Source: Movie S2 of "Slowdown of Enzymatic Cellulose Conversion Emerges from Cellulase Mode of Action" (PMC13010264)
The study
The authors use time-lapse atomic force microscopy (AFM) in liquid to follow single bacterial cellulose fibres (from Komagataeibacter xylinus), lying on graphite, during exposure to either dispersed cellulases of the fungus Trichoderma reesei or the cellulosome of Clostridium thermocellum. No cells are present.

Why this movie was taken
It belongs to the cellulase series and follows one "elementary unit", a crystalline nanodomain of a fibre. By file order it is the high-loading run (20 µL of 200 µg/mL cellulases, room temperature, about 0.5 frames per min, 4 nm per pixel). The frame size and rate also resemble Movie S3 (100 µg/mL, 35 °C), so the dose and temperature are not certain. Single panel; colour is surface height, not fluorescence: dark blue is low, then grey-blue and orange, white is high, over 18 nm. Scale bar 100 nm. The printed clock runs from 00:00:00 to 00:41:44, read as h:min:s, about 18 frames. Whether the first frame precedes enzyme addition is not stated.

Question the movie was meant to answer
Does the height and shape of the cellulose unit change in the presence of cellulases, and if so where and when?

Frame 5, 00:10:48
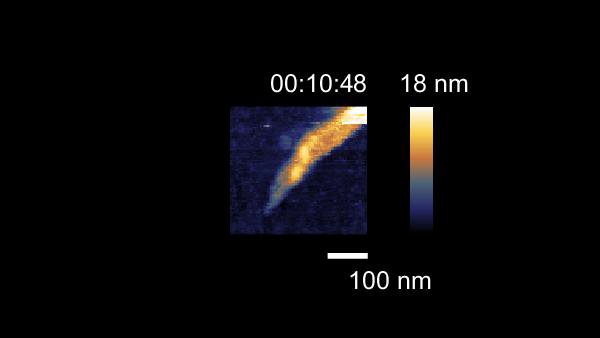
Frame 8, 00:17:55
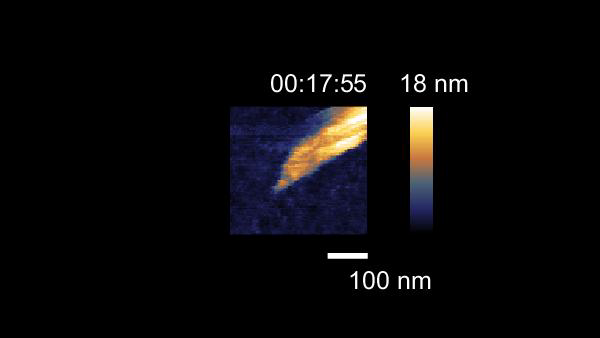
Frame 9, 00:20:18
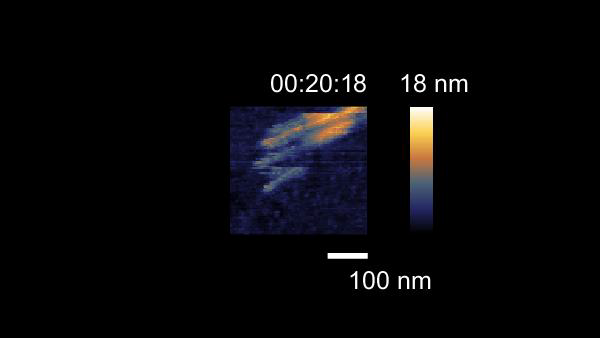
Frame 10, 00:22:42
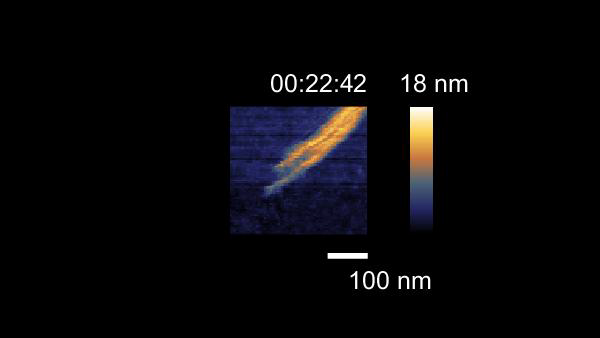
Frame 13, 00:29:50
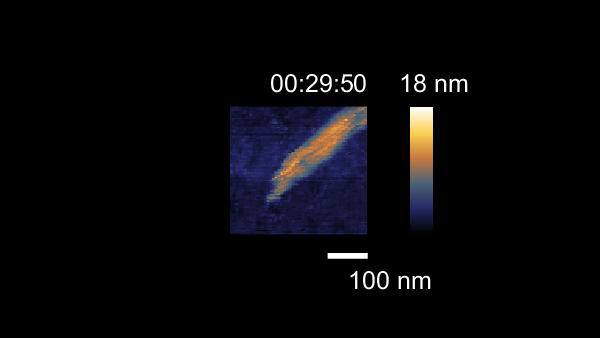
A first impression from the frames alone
An exposed thin free strand survives about 19 minutes although the earlier stub vanished in under 5. Frames: after the break at 00:10:48 a tapered stub about 100 nm long is almost gone by 00:15:33, and the end then stops near the former step to the taller segment. From 00:22:42 one sub-bundle protrudes about 45-50 nm as a strand only 6-8 nm high. A similar overhang is still there at 00:41:44, after a temporary merging. Known: the T. reesei mixture has enzymes for both chain ends, so a thin free end should be good substrate whatever its polarity. Inference: the stub may have gone mostly by detachment, the surviving strand may be a better-packed core, or enzyme activity may have fallen by then. The contrast within one fibre could help separate mechanical from enzymatic loss.

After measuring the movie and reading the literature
A thin cellulose tip outlasts an earlier one
In one cellulose fibre under attack by fungal enzymes, one thin broken end was mostly lost within about two and a half minutes, while a later thin end kept its length for 19 minutes even though it lost as much thickness-related volume as its neighbouring material.

Fungal cellulases whittle a bacterial cellulose fibre on graphite. The first reader saw one thin end vanish quickly and a later one persist, and hoped the contrast would separate mechanical from enzymatic loss. The decisive tests, scans without enzyme and addition of fresh enzyme, do not exist here, and the comparison is one stub against one strand in one fibre. Cause is therefore untested.

The contrast itself is seen. At 10:48 a stub about 95 nm long and mostly 4-6 nm high tapers from the break; 143 s later 55-75 nm of it is gone. From 22:42 to 41:44 a 5-6 nm strand protrudes in 9 of 9 frames, on the same side of its neighbour.

Three measurements go against reading the strand as exceptional. It shortens by 15-20 nm between its first two frames, and a fitted slope of -0.4 to -0.8 nm/min leaves slow shortening open, although it is flat afterwards. It loses about a third to a half of its volume, much like the body behind it. And the whole unit is static at the end: 300 nm long in frames 15-18 and 60-62 thousand cubic nm in frames 16-18. Before frame 15 the other end is outside the field.

The other cellulase movies show both behaviours. In Movie S3 a 3-4 nm remnant lasts over half an hour. In Movie S1 a thin stretch still 4-6 nm high at 48 min drops to about 2-3 nm within 8 min. This repeats the sudden loss and also counts against my first explanation: being thin and late does not by itself protect cellulose.

In the source paper, Fig. S15 outlines the protruding remnant, Fig. 5C shows volume flattening, and Fig. S18A shows the stiffness rising mainly between 28 and 33 min, around the upper break. Earlier work from the group found that ends are accessible but ablation often begins internally, and that enzyme clusters strip fibrils in 40 nm jumps at 1.2 nm/s, at defects or loose ends. The stub needed only 0.4-0.5 nm/s, so detachment is possible but not required.

I conclude, at about 60%, that this is the known pattern of pauses, bursts and general slowdown. Mechanical loss of the stub and falling enzyme activity remain open. What is new is only the description of two ends of one fibre with different lifetimes.

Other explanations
1. Stub detached or displaced mechanically: about 0.4 (not exclusive). For: the fibre swings and frame 9 shows pieces swept during the scan; the shared 40% volume drop between frames 14 and 15 coincides with the upper break. Against: published enzyme speed suffices; no loose piece in frame 6.
2. Strand is a specially packed core: about 0.05. Against: it loses about the same fraction as the body; at 21-26 min its modulus looks as low as the body's, by eye. For: it looks pale at 40 min, but thin material is subject to the substrate 'bottom effect' the authors name.
3. Enzyme lost, inactivated or inhibited in the cell: about 0.15. For: all parts stall together. Against: bulk tests attribute slowdown to changed substrate. Untested here.
4. Slow shortening hidden by scatter or by joint recession of both tips before frame 15: about 0.3. Fitted slope -0.4 to -0.8 nm/min; total length is constant only in frames 15-18.
5. Display, drift or crop artefact: about 0.05; the overhang is an internal ruler.

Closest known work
PMC8576811 (opened) is nearest: T. reesei cellulases on bacterial cellulose by AFM; ends well accessible, yet ablation often starts internally; fibres thin with the interior kept. It does not follow one broken end.
PMC9442579 (opened): burst removal of whole fibrils at defects or loose ends. Same fast-loss kind; no long-lived end followed.
PMC13010264 (source, opened): same run, general slowdown, remnant outlined.
Left as new: only a description of two thin ends of one fibre with different lifetimes. Search hits PMC8390518, PMC4828794 and PMC9968341 were not opened.

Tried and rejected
Frame-to-frame registration for absolute tip shift: near-equal optima 12-75 nm apart, used only as loose support for frames 5-6. Upper constriction as a ruler in frames 10-14: clipped by the field edge. Raw tip coordinates: shift about 30 nm between frames 14 and 15 without change in overhang, so unit or crop moved. First decoding of Movie S1 failed (constant 18.2 nm from a wrong colour-bar crop), redone; its frames 19-23 are brighter overall, so heights there are unreliable. My earlier statement that the stub loss repeats in no movie is withdrawn after a check. A claim that the strand resists better than the body was dropped after a check.

